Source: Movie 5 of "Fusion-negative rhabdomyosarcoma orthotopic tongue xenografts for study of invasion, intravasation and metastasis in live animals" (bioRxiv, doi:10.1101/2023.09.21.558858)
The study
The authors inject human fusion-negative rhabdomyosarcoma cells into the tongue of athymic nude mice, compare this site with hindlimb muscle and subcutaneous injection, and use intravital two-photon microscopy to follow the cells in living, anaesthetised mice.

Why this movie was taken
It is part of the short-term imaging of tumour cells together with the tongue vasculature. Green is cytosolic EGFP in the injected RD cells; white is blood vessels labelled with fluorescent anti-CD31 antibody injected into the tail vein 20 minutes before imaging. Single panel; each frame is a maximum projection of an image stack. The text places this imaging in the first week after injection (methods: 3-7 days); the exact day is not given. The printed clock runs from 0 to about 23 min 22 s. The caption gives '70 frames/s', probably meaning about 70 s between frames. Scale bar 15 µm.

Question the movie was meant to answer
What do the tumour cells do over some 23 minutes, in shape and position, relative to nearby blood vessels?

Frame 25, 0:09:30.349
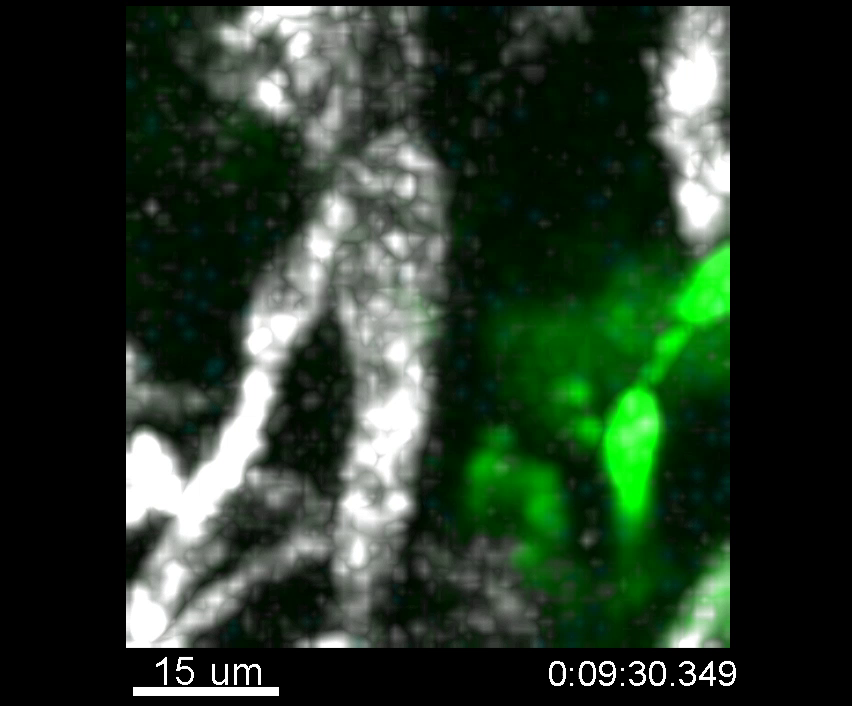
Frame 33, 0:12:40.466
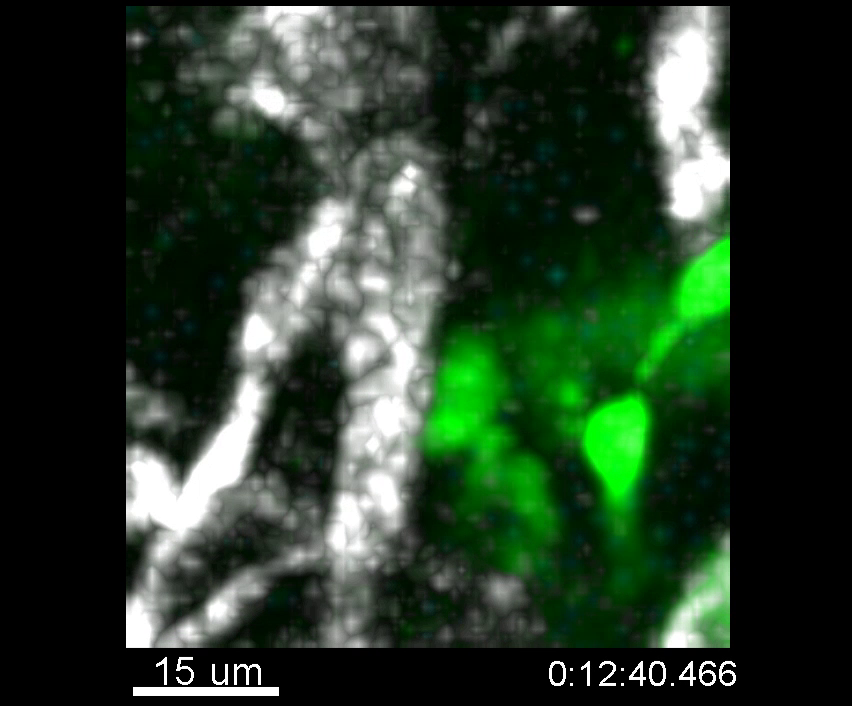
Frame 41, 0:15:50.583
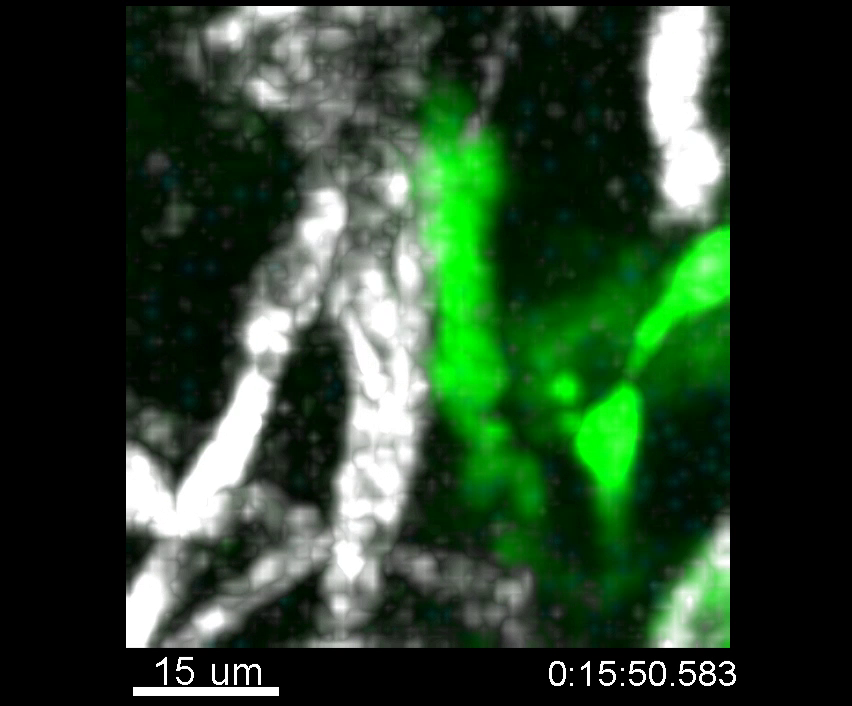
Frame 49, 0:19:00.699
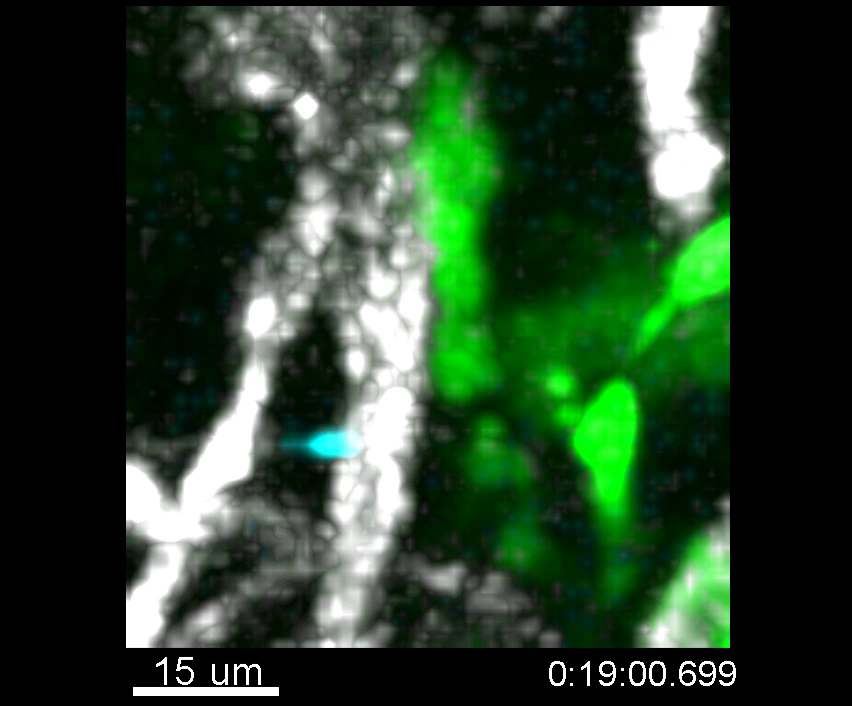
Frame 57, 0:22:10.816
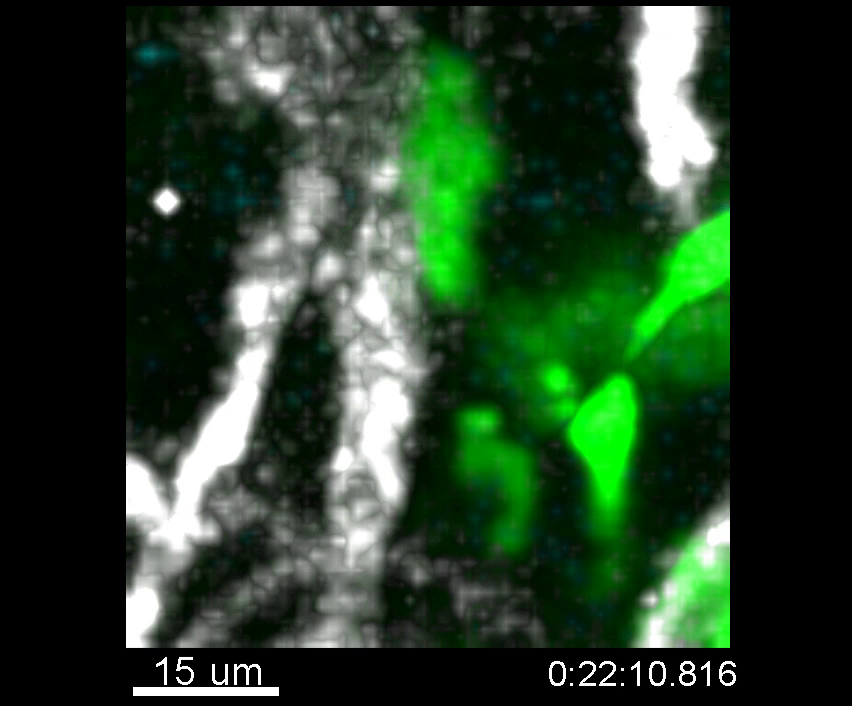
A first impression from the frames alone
The fast EGFP-positive material may not be a typical RD cell: possible host phagocyte carrying EGFP, or a distinct amoeboid subpopulation. Seen: the column and hook are dimmer and more mottled than the smooth, saturated teardrop cell. The column advances many micrometres between successive stacks, while the teardrop cell keeps its place. Established: nude mice keep macrophages and neutrophils, phagocytes can take up tumour fluorescent protein, and leukocytes can crawl near vessels at several µm/min. Inference: brightness, texture and speed together raise a question of identity. Greater depth or low EGFP expression could also explain the look.

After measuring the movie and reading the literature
Is the fast green cell really tumour?
One dim green body really does surge along a tongue blood vessel while a brighter green cell largely stays put, but its supposedly mottled texture does not hold up under the stricter measurement, and nothing in the movie shows whether it is a tumour cell or a mouse immune cell that has taken up green protein.

The question cannot be settled here: no marker for human or mouse cells was imaged in this movie or in any of the five others opened. What can be checked is the appearance and motion of one green body, which appears low in the field, reaches a capillary and spreads up along it while a bright teardrop-shaped cell nearby moves little.

The motion is real. The file holds 31 distinct stacks, mostly 47.5 s apart. After drift correction the front advances about 29 µm in under five minutes, reaching 16 and 9 µm/min in two successive intervals and 4 µm/min or less otherwise. Neighbours keep their brightness and sharpness through the jump, so a sudden change of focus is not the cause. They do brighten slowly afterwards, so depth drift may add to the body's growth. This is a front speed: the rear stays until about 19 minutes, then draws up at roughly 3 µm/min, and a lower fragment, possibly a second cell, stays behind.

The visual case for a different identity is weak. The body is dimmer: 0% against about 70% saturated core pixels. It is not more mottled: core variation is about 0.03, against 0.045 in the teardrop and 0.04-0.055 in an out-of-focus cell. A looser test that included edges and vessel overlap put it slightly higher in one of four stacks. Off the vessel it is purely green, like its neighbours. The even signal lacks the bright inclusions of freshly swallowed protein, although diffuse uptake could look the same.

Speed does not settle identity. In one of the five other movies, Movie 4, an arm joined in projection to a large branched green body advances about 11 µm in about 87 s. If that body is tumour, tumour cells here extend this fast; but it too is known only by its EGFP. At 34 µm or more the Movie 5 body is too large for one neutrophil or lymphocyte, but a macrophage fits. The source reports monocytic infiltrates, and motile stromal macrophages are known in mammary tumours. Carcinoma cells on thin fibres average 1.2 µm/min, below this front, though that is a whole-cell average.

The paper prints this sequence as Fig. 7I, an RD-EGFP cell homing to a vessel. The motion is therefore already reported, and what remains is a fair caution about a missing control. I favour a tumour cell at about 0.72 and an EGFP-carrying macrophage at about 0.15. Staining for human nuclear antigen and mouse F4/80, or labelled myeloid hosts, would decide.

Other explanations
1. Host macrophage or monocyte carrying tumour EGFP, about 0.15. For: the paper reports frequent lymphocytic and monocytic infiltrates in these tumours and discusses nude-mouse macrophages; a long macrophage fits the size; the front is fast. Against: fairly even EGFP rather than bright vesicles, a similar arm in Movie 4 continuous with a large body. No marker excludes it.
2. Single neutrophil or lymphocyte, under 0.03: body too large; a stream of several is not excluded.
3. A distinct amoeboid RD subpopulation: cannot be tested with one object; included within the tumour-cell reading.
4. Two bodies overlapping (hook cell and column cell), about 0.25 as a sub-question under any identity: the column and hook separate at about 19 min and the hook stays.
5. Entry into the stack from another depth: likely contributes to growing area and brightness, since neighbours brighten slowly too, but not the whole effect, since they are stable through the jump.
6. Autofluorescent or CD31-positive host cell: disfavoured by near-zero red and blue off the vessel; weak, since the display was thresholded.

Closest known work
Nearest: 10.1101/2023.09.21.558858 (source, opened): same movie and same motion, labelled RD. Left over: front speeds, the texture check, and the remark that identity rests on EGFP alone; none is a new biological finding.
PMC5946803 (opened): genetically labelled macrophages in mouse mammary tumours include a motile stromal class and a slower perivascular class; those cells carry their own EGFP, and uptake of tumour EGFP is not the topic of the passages read.
PMC6370915 (opened): cites intravital xenograft work that amoeboid migration is favoured at invasive fronts and finds amoeboid melanoma cells near macrophages and vessels; other tumours.
PMC8234170 (opened): carcinoma cells on thin fibres average 1.2 µm/min, alternating with macrophages in streams; slower than this front.
PMC10353338 (abstract only): DiI passes from tumour cells to host cells in zebrafish xenografts; same caution, other label and host.
PMC8331046 (abstract only): breast cancer cells move toward and along endothelial networks in 3D culture.
No paper testing this in RMS tongue xenografts was found.

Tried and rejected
Texture as an identity cue: rejected, because the stricter core test puts the column below its neighbours; the looser test gave it slightly more in 1 of 4 stacks. Sudden refocus or drift as cause of the jump: rejected, though slow depth drift is likely. Spectral difference: none found. The first area count merged the column with the haze and was replaced by narrower regions. A memory error left Movies 6 and 7 unmeasured; judged by eye. Five searches on EGFP uptake, mistaken identity and fast leukocytes or tumour cells gave no direct test; one further search was refused by the limit.

